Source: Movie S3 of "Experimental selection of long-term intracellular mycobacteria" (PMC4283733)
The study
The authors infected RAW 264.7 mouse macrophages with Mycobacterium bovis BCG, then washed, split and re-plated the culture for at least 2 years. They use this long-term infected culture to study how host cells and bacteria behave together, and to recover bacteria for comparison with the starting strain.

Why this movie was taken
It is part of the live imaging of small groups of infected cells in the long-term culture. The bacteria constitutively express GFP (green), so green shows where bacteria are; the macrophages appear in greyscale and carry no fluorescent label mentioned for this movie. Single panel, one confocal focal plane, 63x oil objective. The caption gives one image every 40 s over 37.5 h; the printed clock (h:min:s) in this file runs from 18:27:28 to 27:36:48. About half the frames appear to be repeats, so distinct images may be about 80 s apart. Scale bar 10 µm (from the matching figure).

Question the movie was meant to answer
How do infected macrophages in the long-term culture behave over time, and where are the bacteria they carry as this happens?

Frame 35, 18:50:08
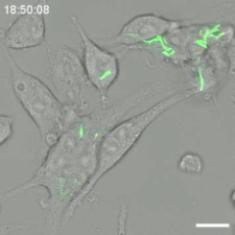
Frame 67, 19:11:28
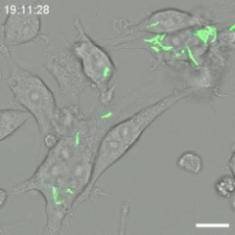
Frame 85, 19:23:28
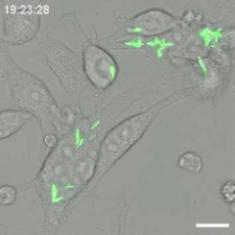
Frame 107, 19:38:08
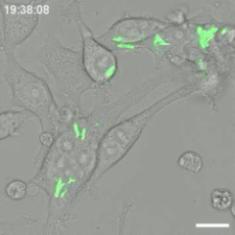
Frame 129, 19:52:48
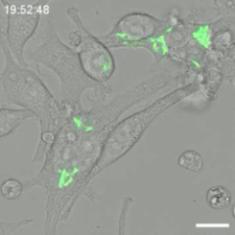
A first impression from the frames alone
One bacterial chain seems to end up shared between two macrophages. Seen: at 18:50 the outer aggregate beside the heavily loaded cell is one zigzag chain. By 19:23 it has split: one clump stays with the heavily loaded cell and the other travels outward with the neighbour. That bundle sits in a thin strip beneath the neighbour and by 20:55 has merged with the signal in the rounded neighbour. The neighbour then divides. The notes conclude that the strip was the neighbour's own trailing edge, but do not explain how pieces of one connected chain came to lie in two hosts. Inference: a clump may have been torn across a cell-cell contact (nibbling, or uptake of a process), which would spread live bacilli without host death. The alternative is that two overlapping cells each held separate clumps that only looked joined in projection.

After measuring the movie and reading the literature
A bacterial cluster parts between two touching macrophages
In one event in one movie, a cluster of glowing bacteria where two macrophages overlap came apart and one part moved off with the neighbouring cell, but the movie cannot show which cell held each part beforehand.

What cannot be tested comes first. This file has one focal plane, no membrane label and no viability marker, so it cannot show which macrophage held each bacterial piece. The event is one case in one pair of cells.

At the upper right, a heavily loaded macrophage overlaps a neighbour that later divides. At 18:50 a zigzag of bacteria about 9 µm long lies at their border, and in brightness it is continuous in several frames. By 19:23 the cluster has parted. The parting is present in brightness in 10 of 10 kept frames from 81 to 99, so it is not just colour compression. The outer bundle moves left with the neighbour's rod while the rest stays. When the neighbour rounds up, the bundle's signal joins its rod's, and the summed green is similar before and after.

Two parts of the first reading need correction. The neighbour already carried a rod at frame 1. And the pieces are not the two halves of the original zigzag: extra rods come into focus, the hook leaves and rejoins, and the break is at x of about 141-147 rather than at the earlier hinge near 158-164.

I prefer a loose group of rods in an overlap zone, part of which left in a thin trailing edge (about 58%). Live transfer remains possible (about 28%; 22% for the full version with inheritance by a daughter). In its favour, the lobe stayed put while the neighbour's rod was seen at x=136 and later at 156, and only later travelled with it. Against it, the rod is lost in between, and the lobe began leaving before the rod moved. My earlier argument from green thresholds was weakened by 16-pixel colour blocks and is withdrawn.

Neither other movie repeats the event exactly. S2 has one related case: a labelled recipient without green in 9 of 9 earlier samples has a bundle inside its outline at 05:50, but the signal later drops out of the plane in several samples. The paper marks that donor's death at 09:45, and viability before then was not tested.

The source paper proposes efferocytosis and host division, and its figure of this movie starts after the parting. Transfer between living macrophages is already published for M. marinum and for Francisella and Salmonella. At most this is an unproven further example. Two-colour membrane labels with z-stacks would decide it.

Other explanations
1. Live transfer across the contact (nibbling or uptake of a process), about 28%. For: continuous zigzag; lobe unmoved, then moving with the neighbour; the strip's lower border looks continuous with the loaded cell. Against: the neighbour already had bacteria; the lobe end began to leave (144 to 132, frames 69-79) while the rod stayed at 149-151, so the body did not pull it away; no pinching seen; the break is not at the original hinge.

2. Bundle outside or between cells, swept along or engulfed, about 12%. For: at frames 217-219 it lies beside the rounded outline. Against: the paper reports gentamicin did not lower viable numbers and supernatants had no colonies.

3. Pure artefact, about 2%. Block compression could create gaps in green, but the parting is also plain in brightness (10 of 10 frames).

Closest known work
Nearest for mycobacteria: PMC5610147 (Cambier 2017, passages opened). M. marinum passes from resident macrophages to monocytes between living cells in zebrafish, not reduced by caspase inhibition, described as a fusion event. Same: mycobacteria, macrophage contact. Differs: in vivo, PGL-dependent; the bacteria selected here lack PGL.

PMC4786427 (Steele 2016, passages opened): live Francisella and Salmonella pass between touching macrophages with membrane-marker transfer. It cites Onfelt 2006 (not opened) for direct M. bovis transfer between macrophages.

PMC12043706 (2025, passages opened): merocytophagy; lists M. marinum.
PMC6499538 (2019, abstract only): transferred Francisella in double membranes.
PMC5319838 (Mahamed 2017, passages opened): spread by uptake of dead cells.

Left as new, only if transfer were proven: one cluster dividing between two already infected macrophages in a long-term culture. I found no paper showing that.

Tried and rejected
- My earlier "two lobes at high green threshold" argument: 34 of 38 frames had two or more objects at G>60 but only 9 of 38 at G>30, and the hinge dip sits on a compression block edge near x=160. In brightness above 20, 25 of 38 frames have two or more objects, counting stray rods and the hook. Not evidence for two clumps.
- First automatic rod tracker locked onto a fixed block at (129,33); replaced in a check. The rod is not detected in frames 43-55, so identity across the gap is inferred.
- "Rod and lobe moved left together over frames 61-85": true only as net displacement; the lobe end left first.
- Rod-bundle step correlation 0.55 is inflated by frames 99-111, where both tracks lie on one merged object.
- Optical-flow host assignment: correlations 0.0-0.3, not discriminating.
- Stage-drift registration failed because the debris moves; relative positions used.
- Uptake by the lower cell (cell 3): no extra green there after division.
- Ownership of the strip from brightfield: undecided.

